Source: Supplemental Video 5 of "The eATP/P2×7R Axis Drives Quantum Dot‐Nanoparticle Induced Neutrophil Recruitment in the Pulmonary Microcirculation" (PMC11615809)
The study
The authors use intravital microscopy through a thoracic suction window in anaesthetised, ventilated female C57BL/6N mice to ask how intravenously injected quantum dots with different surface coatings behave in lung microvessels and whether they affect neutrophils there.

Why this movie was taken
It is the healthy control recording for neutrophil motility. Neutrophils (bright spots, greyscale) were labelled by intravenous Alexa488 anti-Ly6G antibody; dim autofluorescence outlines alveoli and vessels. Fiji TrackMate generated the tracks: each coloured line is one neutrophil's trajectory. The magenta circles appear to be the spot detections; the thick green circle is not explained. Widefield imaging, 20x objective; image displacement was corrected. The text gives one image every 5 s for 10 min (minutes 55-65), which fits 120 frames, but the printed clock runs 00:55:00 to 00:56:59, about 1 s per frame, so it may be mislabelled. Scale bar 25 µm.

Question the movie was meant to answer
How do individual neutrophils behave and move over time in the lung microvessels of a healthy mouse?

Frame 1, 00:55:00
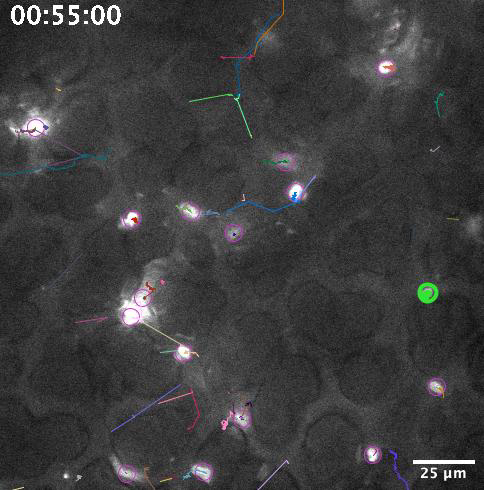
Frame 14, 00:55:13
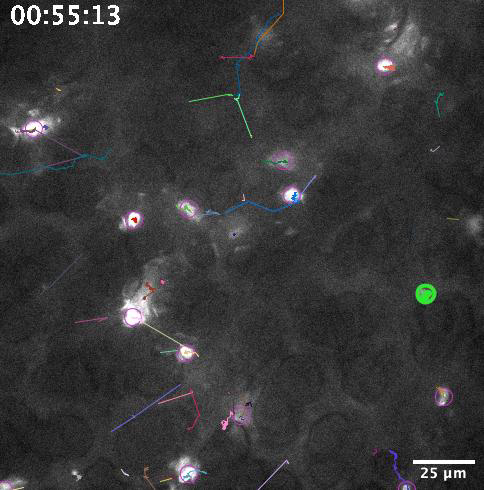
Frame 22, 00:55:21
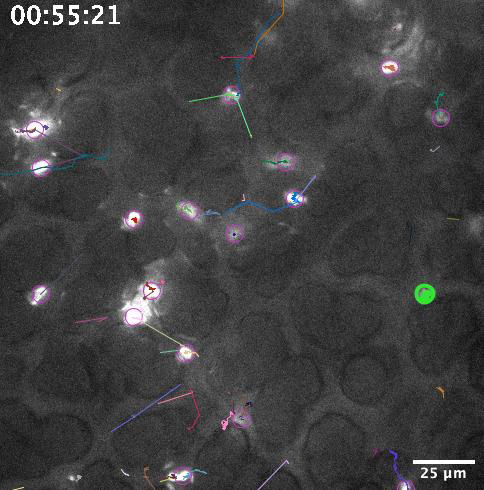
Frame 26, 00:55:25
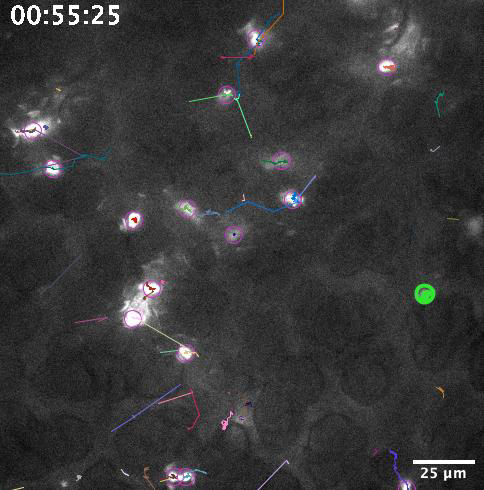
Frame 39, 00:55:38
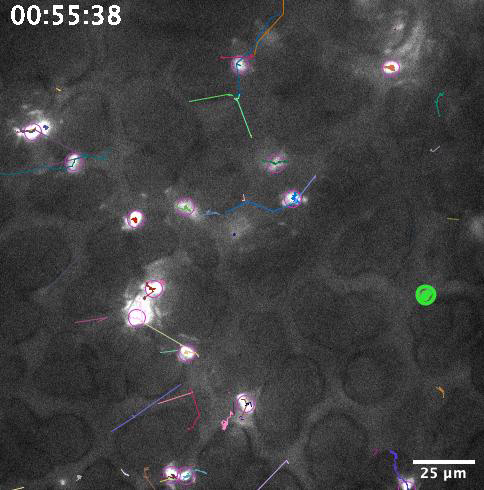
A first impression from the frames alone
One faint neutrophil appears to creep throughout the movie, turning toward the site where flow-driven cells stop. The notes treated this cell as doubtful haze after about frame 72. Across the contact sheets, though, a faint body drifts steadily away from its start, turns toward the upper-border stop by about frame 69, and becomes compact again at frames 117-120. By eye its net path is roughly 15-18 µm, about twice what the summary credits. Bright neighbours stay within a few µm. The hopping cells come down the upper-border vessel toward the same stop, so the creeper approaches it from the opposite side. If flow continues past the stop into the creeper's segment, the creeper would be moving upstream. That is inference, because no plasma or vessel label shows flow direction. The late track link from the stop to this body probably joins two different cells.

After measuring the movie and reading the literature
Slow neutrophil signal round a lung bend
In a healthy mouse lung, one dim neutrophil signal shifted about 17 micrometres round a bend in ten minutes, probably one slowly moving cell but possibly two, and nothing shows whether it went with or against the blood.

Lung capillaries are narrower than a neutrophil, so many neutrophils linger in them, squeezing and crawling. The first reader saw one dim cell apparently doing this through the whole movie. I re-tested that single event.

The key doubt comes first. Whether it is one cell cannot be settled. At frame 71 the brightest point jumps 6.1 µm, and on either side two nearly fixed lobes coexist while one fades and the other persists. Total signal is not conserved: it rises by about a quarter, then falls to about 60% of its starting value. The continuous band in the kymograph and the smooth centroid looked reassuring, but a synthetic fade between two fixed spots is just as smooth. Two bodies therefore remain at about 30%.

What is seen is displacement. The signal ends 17 µm from its start. In two stretches the peak itself translates: 9 µm in frames 26-60 and 4.4 µm in frames 104-118. Between them, and in the first 24 frames, it barely moves, so "steadily throughout" is too strong. Tissue shifts at most about 3 px the other way, and 5 of 5 stationary neighbours move under 2.5 µm, so drift is excluded. The lobes lie within a stretched neutrophil's length, and the leading lobe marks where the signal goes next. One cell stretching round a corner is the best reading, at about 60%.

The reader's claim that the late track link is false is right: a cell sits at the stop in 11 of 11 frames 106-116 while the body is visible elsewhere.

Upstream movement is untested. No label shows flow. Of 3 departures from the stop, 1 is seen and goes left, away from this segment; 2 are missed. At frame 120 the signal is still 15 µm from the stop.

If this is one cell, the behaviour is ordinary. The source paper measures crawling in healthy lungs, with pooled control velocities of 9.6-10.9 µm/min (Figures 2H, 5C, 6D); at about 1.9 µm/min overall this is slow (assuming 5 s frames). Figure 2G draws the early track and the false link. The nearest paper opened, PMC12126238, reports prolonged, tortuous, deforming transit in 75% of lung neutrophils. Nothing is left as established and new. Video 4 is too short to test a repeat.

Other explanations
1. Two bodies: one creeps to the corner by f60 and fades, another brightens beyond it and moves on after f104: about 30%. For: the jump, near-fixed lobes and non-conserved signal. Against: dim lobe tracks the first cell's arrival; route continuous; no separate arrival of a second cell seen.
2. Optical effect of alveolar surfaces or focus making the displaced lobe: about 5%. Curved ghosts are visible. Plain tissue drift is excluded.
3. Extravascular neutrophil: about 5%; antibody was intravenous but no vessel label is shown.
Within the one-cell reading, passive squeezing and active crawling cannot be told apart. Movement against flow (about 6% overall): no flow label. Of 3 stop occupancies ending in the movie (f26, f44, f116), 1 exit is seen and goes left, (223,93) to (188,102), not into this segment; 2 are unseen. Cells in the vessel just below appear successively further left, the creeper's early direction, but their identity between frames and relevance to this segment are inferred.

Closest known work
Nearest: PMC12126238 (opened, passages): 75% of neutrophils in lung had prolonged transit, many with tortuous paths and deformation in narrow capillaries. Same kind of behaviour. Left as new: nothing established; only one more example.
PMC11615809 (source, opened): crawling in healthy lung microvessels, pooled.
PMC8089477 (opened, passages): steady-state lung neutrophils crawl, tether or adhere; cites transit of 2 s to 20 min.
PMC13419584 preprint (opened, passages): lung PMN speed 0.10 µm/s (6 µm/min) with pauses and local turns; infection work included.
PMC12077900 (opened, passages): crawling/arrested lung neutrophils after kidney injury; inflamed.
PMC4192594 (opened, passages): neutrophils crawl with and against flow in skin capillaries near S. aureus.
PMC10503216 (opened, passages): in vitro, 50% of long-crawling neutrophils go against flow; flow known.
PMC10651737 (not opened, abstract seen): review of upstream migration.
PMC5472445: recalled lead, not in the open collection.

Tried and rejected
- Smooth centroid and kymograph as proof of one cell: rejected, since a synthetic fade between two fixed spots is as smooth. I lowered one-cell from 80% to 60%.
- Greedy tracking of neighbours as controls: jumped between cells; replaced by fixed-window centroids.
- Two-Gaussian fits: components swap and passing cells capture them; used only for two-lobed shape.
- Component models outside the corner: two fixed patches also explain 95.5% in f25-68 and 94.1% in f95-120, where the peak visibly translates, so high variance explained does not by itself prove two bodies.
- Flow direction from passing cells: 5 s sampling loses 2 of 3 exits. A faint body near (259,116) f52-56 could not be linked.
- Repeated frames: none. Video 4: too short.

